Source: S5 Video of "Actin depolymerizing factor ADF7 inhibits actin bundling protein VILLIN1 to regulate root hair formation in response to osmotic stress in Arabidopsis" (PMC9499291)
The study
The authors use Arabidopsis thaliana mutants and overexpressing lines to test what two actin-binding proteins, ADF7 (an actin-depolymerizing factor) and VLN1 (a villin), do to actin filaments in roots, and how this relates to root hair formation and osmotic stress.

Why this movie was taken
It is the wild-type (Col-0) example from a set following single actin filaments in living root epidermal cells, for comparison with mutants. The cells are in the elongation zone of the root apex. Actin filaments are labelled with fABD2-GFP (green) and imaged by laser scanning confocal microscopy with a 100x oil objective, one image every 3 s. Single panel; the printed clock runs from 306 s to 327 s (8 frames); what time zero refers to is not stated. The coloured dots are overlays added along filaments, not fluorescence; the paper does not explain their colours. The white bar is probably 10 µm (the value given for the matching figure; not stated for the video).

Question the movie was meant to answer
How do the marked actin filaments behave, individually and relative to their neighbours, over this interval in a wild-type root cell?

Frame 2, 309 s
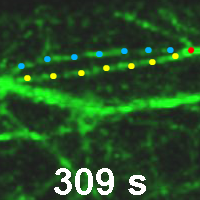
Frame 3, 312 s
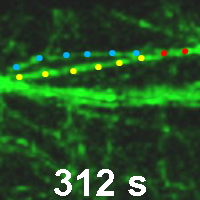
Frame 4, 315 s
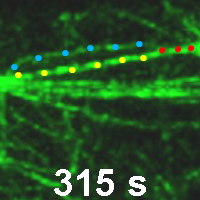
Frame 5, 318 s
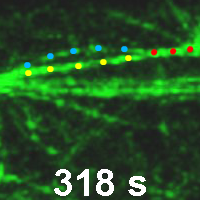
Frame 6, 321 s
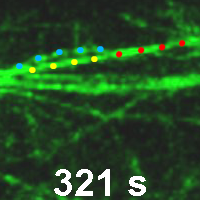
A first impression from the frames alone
Zippering is stop-and-go: contact advances, peels back at 315 s, recovers, then runs to completion. Seen: the fork advances from 309 to 312 s. At 315 s it retreats by about 3 µm (if the bar is 10 µm) while the outer shared stretch stays joined. It recovers by 318 s, moves well inward by 321 s, and no open stretch remains at 324 s. Mid-gap follows the same course: it shrinks, widens at 315 s, then shrinks again. Inference: this fits weak, reversible crosslinks competing with a sideways load, with a firmly held outer segment acting as a seed. The strength of that seed, rather than first contact, may decide whether a pair bundles. Villin is a candidate that this movie cannot test.

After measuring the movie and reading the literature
Approaching actin strands swing apart before joining
In one wild-type root cell, two actin strands drew close, swung apart in a single frame and then merged within nine seconds; whether they had truly joined along the part that reopened cannot be told from these images.

What cannot be tested comes first. No z-stack, faster series, crosslinker signal or force measurement exists for this movie, and there is one pair with one reversal frame. Whether actin strands were joined and then peeled apart therefore stays open.

The first reader saw two dim strands in a wild-type root cell advance towards joining, peel back at 315 s, recover and finish by 324 s. The reopening itself is real. With the dots masked, fits at x=130-136 give gaps of 5.9, 12.4 and 7.0 px at 312, 315 and 318 s, about 1.0, 2.2 and 1.2 µm if the bar is 10 µm. The last place with two separate peaks moves back from about x=130 to about 148, matching the reported 3 µm. The upper strand swings by about 9 px; the lower hardly moves.

Whether a join retreated depends on the definition. At 312 s the gap is smallest near x=133, widens to 8.7 px at x=142-148 and narrows again to 5.0 px at x=158-164. Taking the outermost join, the positions from 309 to 321 s are 172, 155-162, 155-158, 142-146 and 102-106: a stall and a rapid closing. Taking the innermost near-touch, it retreats from about 133 to about 157. The widened stretch rests on a faint signal that may be another strand. Stretches marked as joined at 321 s still fit at up to 5.7 px, so the 5.9 px at 312 s does not exclude joining. The fit also failed at one open position.

I favour, at about 55%, a loosely held strand swinging sideways before capture. The thick bundle nearby reshapes between 309 and 312 s, and the lower strand brightens from 132 to 206 before the merger, so it may not be a single filament. Streaming or myosin as the driver is inference. Reversible zippering is about 22%, a depth effect about 15%, a strand swap about 8%.

None of the three other bundling movies gives a clean repeat: the adf7-2 pair may part at one end at 408 s, the vln1-2 pair stays unchanged, and the double-mutant pair approaches and separates without joining. Skipped frames could hide reversals.

Fig 4C prints these frames; the passages I read count bundling events and do not describe a reversal. The nearest paper, on Arabidopsis guard cells, already reports bundling by zippering, and reversible zippering is worked out for axons. What is left is one sideways reopening in one pair.

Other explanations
1. Reversible zippering (crosslinks peeled by a side load, outer stretch as a seed); about 22%. For: the gap reopens by about 6 px while the outer stretch stays joined; by the innermost rule or last-twin-peak rule the fork retreats 3-4 µm; the 312 s gap is close to that of some joined stretches. Against: a looser stretch lies beyond the near-touch at 312 s; by the outermost rule there is no retreat; one event; no force or crosslinker measured.

2. Depth or focus effect (strands cross in projection at different heights); about 15%. For: single optical plane (slice thickness 0.5 µm), no z-stack, and the upper strand is faint at x=138-153 at 315 s (raw 75-95). Against: its median brightness is unchanged (117, 114, 118 at 312, 315, 318 s), though that median is taken over the brighter dotted part.

3. Strand identity swap on the crowded right side; about 8%. For: 3 s steps, large displacements, a diffuse patch near the fork, hand-placed dots. Against: the left half of the strand keeps a similar shape from 312 to 315 s.

The dot overlays alone are not the cause: masked pixels show the reopening.

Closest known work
Nearest: PMC8578381 (opened, passages read): in Arabidopsis guard cells single filaments touch and bundle 'by a zippering mechanism', and vln3-1 lowers bundling frequency. Same: dotted time-lapse of filaments zipping in living cells. Differs: cell type; no reopening in the passages read.

PMC3426786 (opened, passages read): plant actin bundles form by 'catch and zipper', in vitro and live, citing Khurana 2010. No retreat in the passages read.

PMC13280191 (opened, passages read): modelling paper repeating catch-and-zipper.

PMC5478281 (opened, passages read): axon shafts zipper and unzipper through adhesion against tension, with induced unzippering and rezippering. Same: the physical picture proposed by the reader. Differs: axons, minutes, tested by force.

PMC9499291 (source, opened).

Left as new: one sideways reopening during one actin pair's approach in a root cell. Nine title-and-abstract searches returned no report of such a reopening in plant actin; Khurana 2010 itself was not read.

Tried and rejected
- Fork position from dots alone: they are hand-placed, so I masked them and fitted the strands underneath.
- A single fork rule: the last-twin-peak and innermost rules give a retreat, the outermost rule does not; I report all three.
- 'Never touched at 312 s', my first wording: withdrawn, because joined stretches at 321 s fit at up to 5.7 px, nearly the 5.9 px of 312 s.
- Focus loss: not favoured, since the upper strand's median brightness is unchanged, but not excluded.
- Whole-image drift: cannot change a relative gap (shifts 1.6-4 px).
- Genotype comparison: one example per genotype, uneven frame gaps.
- Summed brightness as a merger test: not used, since merged segments approach 255.

